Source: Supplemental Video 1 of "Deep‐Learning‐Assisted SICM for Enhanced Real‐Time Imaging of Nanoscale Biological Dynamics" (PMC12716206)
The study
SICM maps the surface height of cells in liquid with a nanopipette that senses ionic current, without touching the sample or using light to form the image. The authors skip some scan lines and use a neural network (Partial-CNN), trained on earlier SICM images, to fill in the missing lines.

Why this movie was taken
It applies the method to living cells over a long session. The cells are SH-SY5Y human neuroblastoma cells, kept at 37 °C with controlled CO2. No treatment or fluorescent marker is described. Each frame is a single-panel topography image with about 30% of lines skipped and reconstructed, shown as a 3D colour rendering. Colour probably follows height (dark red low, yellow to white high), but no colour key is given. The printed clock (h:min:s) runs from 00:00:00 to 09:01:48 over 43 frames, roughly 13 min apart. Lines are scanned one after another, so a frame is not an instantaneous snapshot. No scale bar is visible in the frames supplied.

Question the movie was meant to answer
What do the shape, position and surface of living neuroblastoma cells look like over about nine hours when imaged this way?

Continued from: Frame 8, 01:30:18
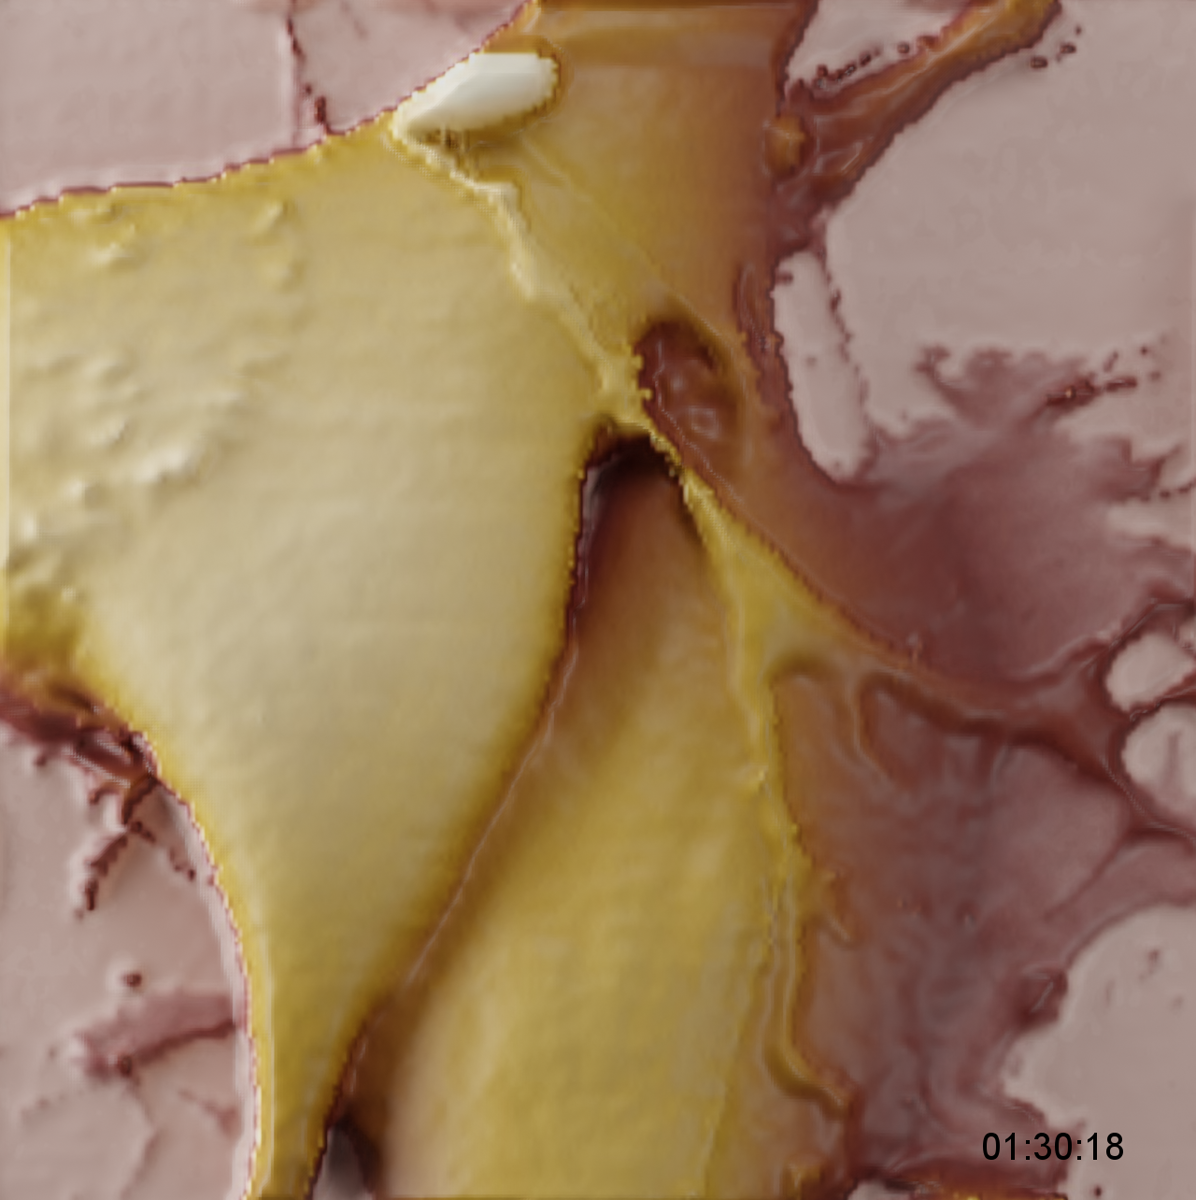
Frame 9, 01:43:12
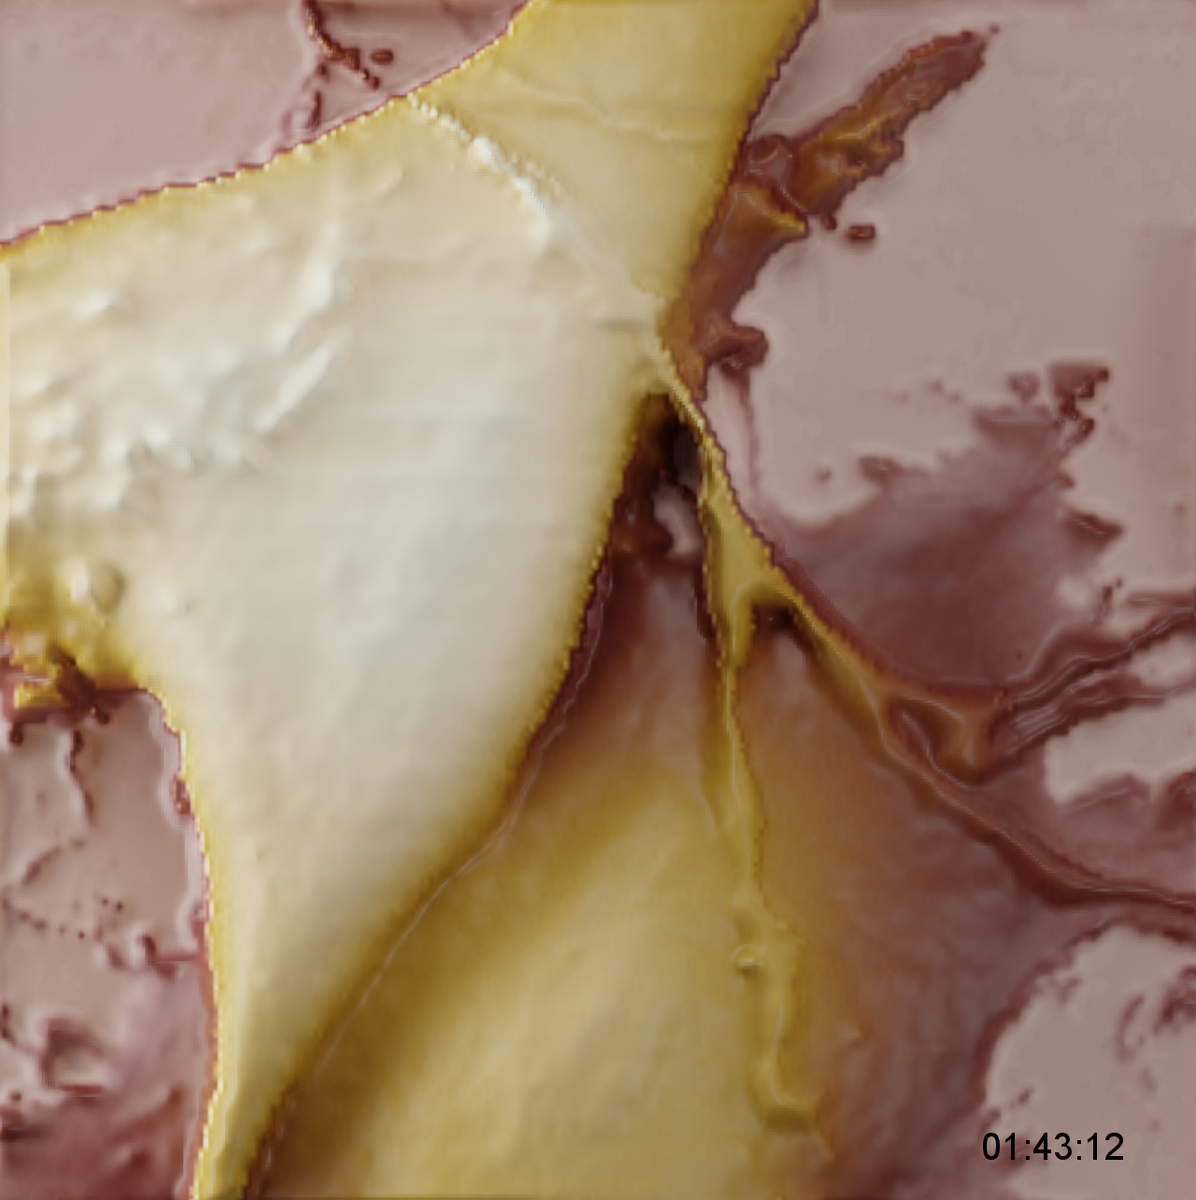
The cell beyond the cable is retracting the lamella it had just spread, and the cleft below the cable is stretching open. Its flank is now steep and straight, with ragged stubs and one thin strand where the broad sheet enclosed a gap, as expected if adhesions failed and actomyosin drew the edge back. A low patch remains beside the central cell, so part of that sheet may belong to the central cell or to the cable process.

The remaining cable has straightened into a sharp fork between the finger-edged neighbour's tip and the central cell's upper surface, so it probably bears load again. The central cell's end has thinned, exposing bare floor in the cleft, while the furrow's far end has closed again: contact keeps being renegotiated.

The tall lump has gone and the main bodies appear higher again, so my earlier "relaxing" reading was probably largely a height-scale effect. The neighbour's surface bumps now form longer folds, more like ruffles than microvilli.

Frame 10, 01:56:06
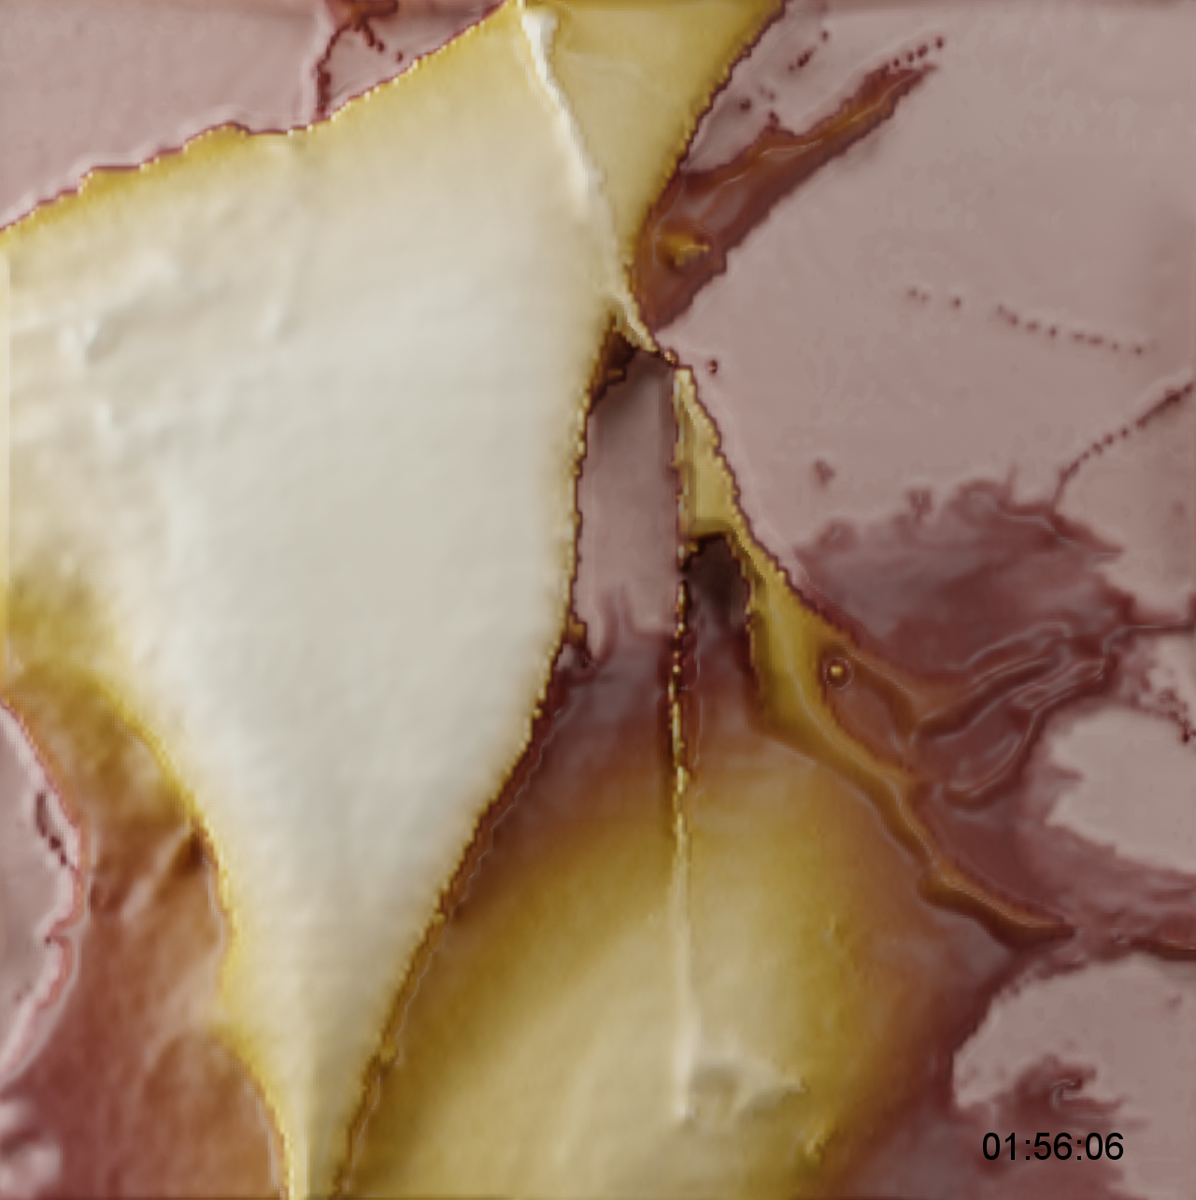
The cleft is opening because the central cell keeps withdrawing its low front. A broad strip of bare floor now lies between it and the finger-edged neighbour, and short spikes on the withdrawing margin look like retraction fibres. Actomyosin contraction with loss of front adhesions probably drives this.

The cable now carries the remaining link across the cleft. Its inner arm has pulled into a straight, beaded thread running onto the central cell's upper surface, while its outer arm has thickened. The junction at the neighbour's tip has thinned to a few beads and may be close to failing, though skipped lines could make a thin suspended thread look broken.

The cell beyond the cable has lost its last strand toward the central cell, yet the low patch there persists, so that patch more likely belongs to the central cell or cable process.

On the neighbour's opposite side, a broad, smooth-edged lamella has covered much of the strand-strewn floor, perhaps extended by the neighbour or a cell beneath it. The neighbour's folds have mostly flattened, as short-lived ruffles would.

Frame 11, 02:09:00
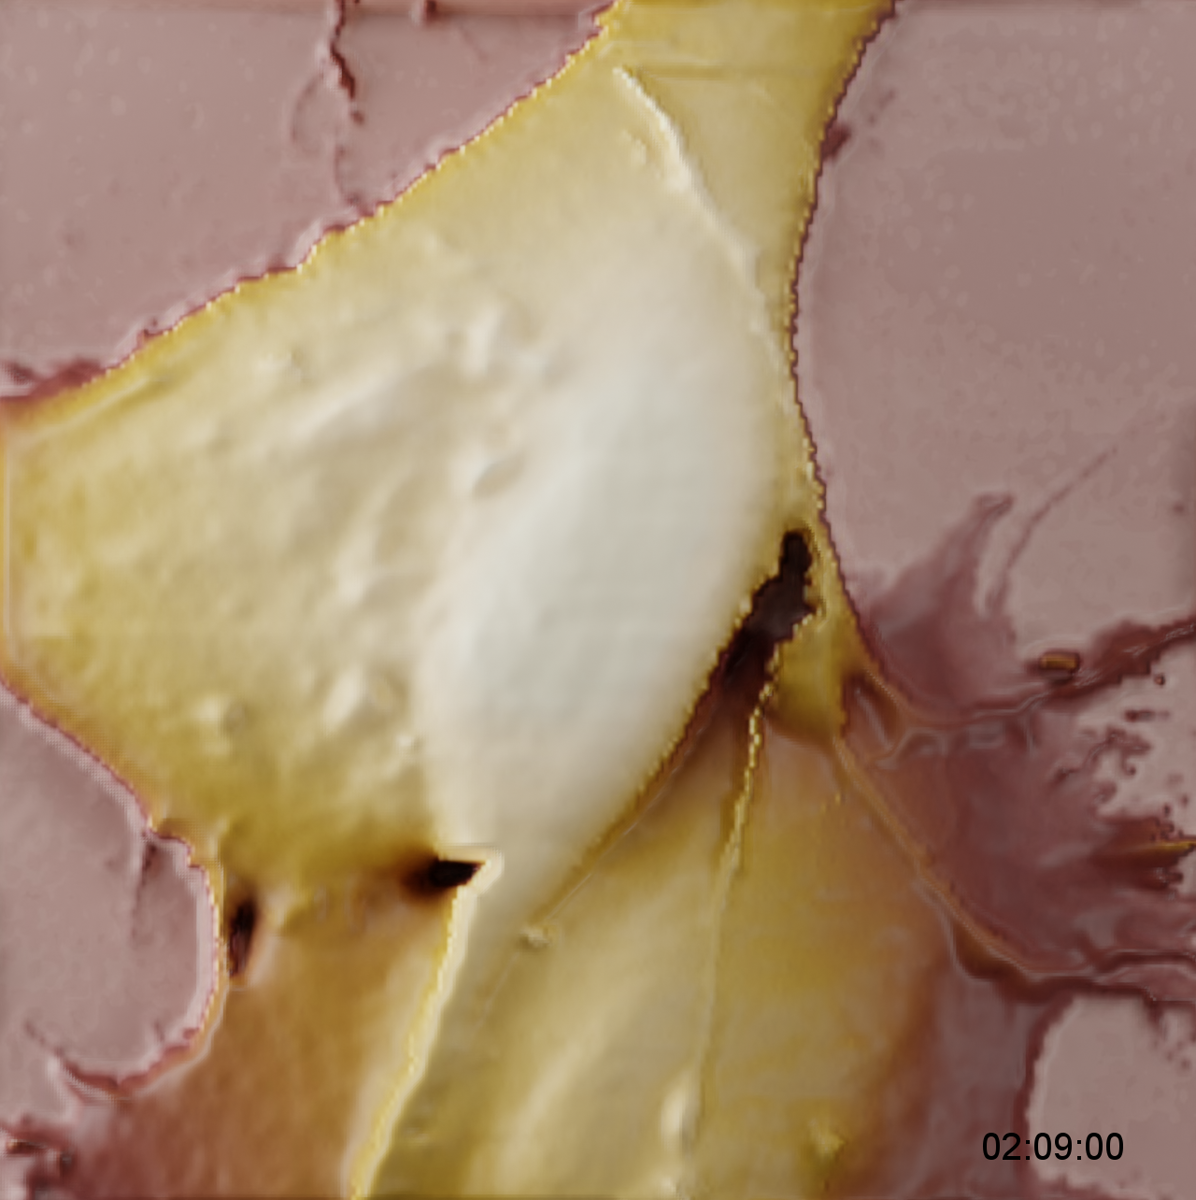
The finger-edged neighbour has surged toward the cable, largely closing the cleft that had been widening. Its flank now covers most of the bare strip, leaving a narrow dark slit, while the upper strand near its margin has barely moved, so drift is not the cause. The tallest part of this cell is now a smooth dome near the advancing flank, with a lower, bumpy region behind. Actomyosin may have moved the nucleus forward, although the dome's sharp rear edge could mark an overlapping second cell.

The cable did not fail, as I had expected: its junction is now a broad band with a taut, concave outer edge, and its beaded inner arm has swung sideways with it. The cell beyond has withdrawn its low process.

Two deep pits have opened between the neighbour's rear and the low lamella, favouring a separate cell there. On its free side, the central cell's spiky lamella has filled much of a bare window, so it is still spreading.

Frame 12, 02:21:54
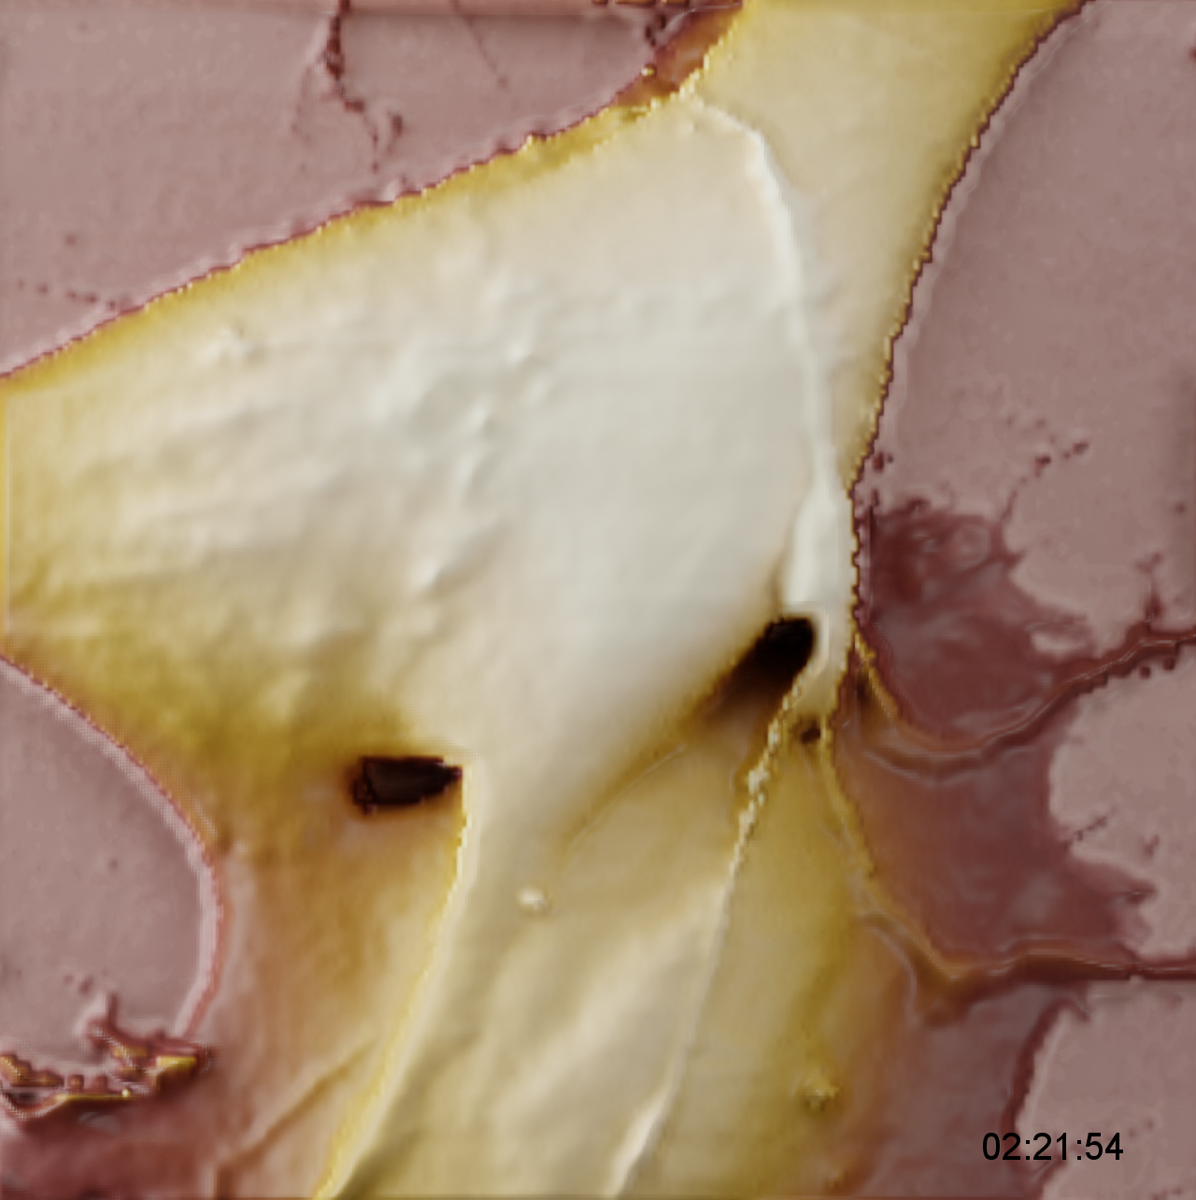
The finger-edged neighbour is pressing further into its contacts, and its body mass is evening out. The dome's sharp rear edge has merged into a continuous slope with short, roughly parallel wrinkles, which weakens my overlapping-cell idea; a moving nucleus or bulk cytoplasm remains plausible. The slit beside the cable has shrunk to a rounded pit, and the furrow below it is shallower, as if the membranes are packing together.

The cable ridge has thickened and shifted outward with the broad band beside it, while strands on the nearby substrate stayed put. Body advance may be crowding membrane against this border, and the ridge may now mark a cell edge rather than a free tether.

At the neighbour's rear, one pit has closed and the other has widened and moved. The low lamella there looks thicker, with a new jagged front, probably ruffling.

The central cell's free-side lamella did not keep spreading as I had suggested: its spiky fronts have drawn back, leaving stretched strands and a larger bare window, consistent with weakly anchored protrusion.

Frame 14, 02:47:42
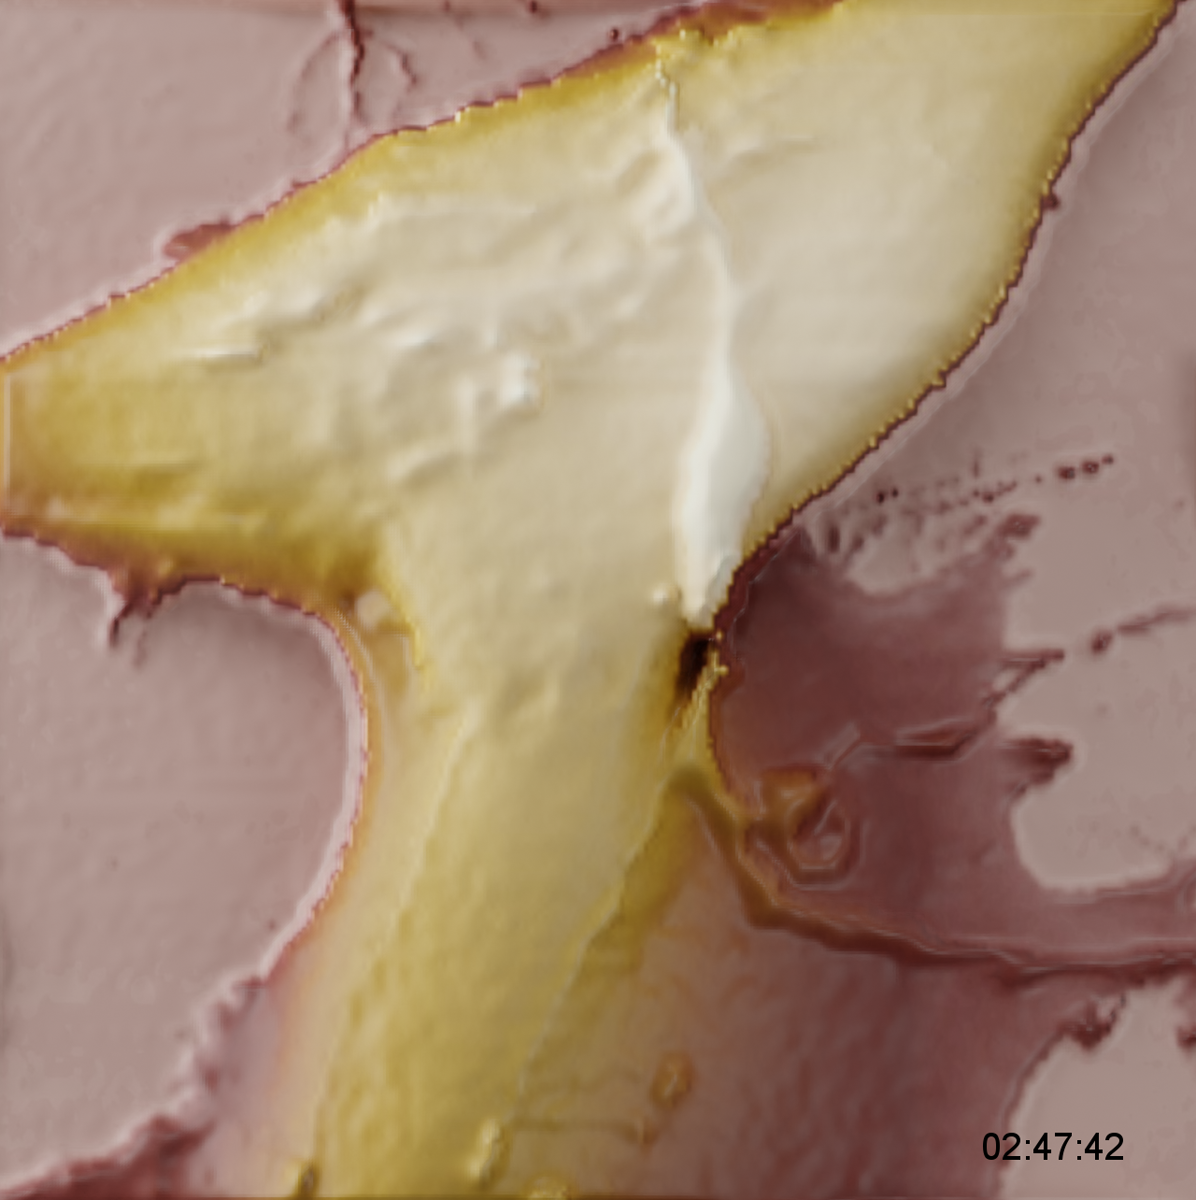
The cells are drawing in their weakly held edges and gathering into one narrower mass, most of it in the last 13 minutes. The low lamella at the finger-edged neighbour's rear has pulled inward, leaving a smooth concave edge, and its pit has closed. Such arcs in other cells form when actomyosin tension pulls membrane between adhesions. The central cell's free flank has thinned to a low sheet, and the cleft beside the cable is almost gone. The furrow between the two cells has faded as well, so I can no longer tell which of them owns the thick band beside the sheet.

One of the two stretched substrate strands has come loose from the outer remnant and curled into a loop near the central cell, while the other still runs outward. This recoil supports the earlier reading of tension. Dotted trails nearby are probably retraction fibres.

Growth continues elsewhere: the neighbour has advanced toward the fixed upper strand, and the cell beyond the cable has broadened. The ridge between them now swells into a tall bulge, supporting a compressed cell border. This bulge may stretch the height scale, so overall flattening is uncertain.

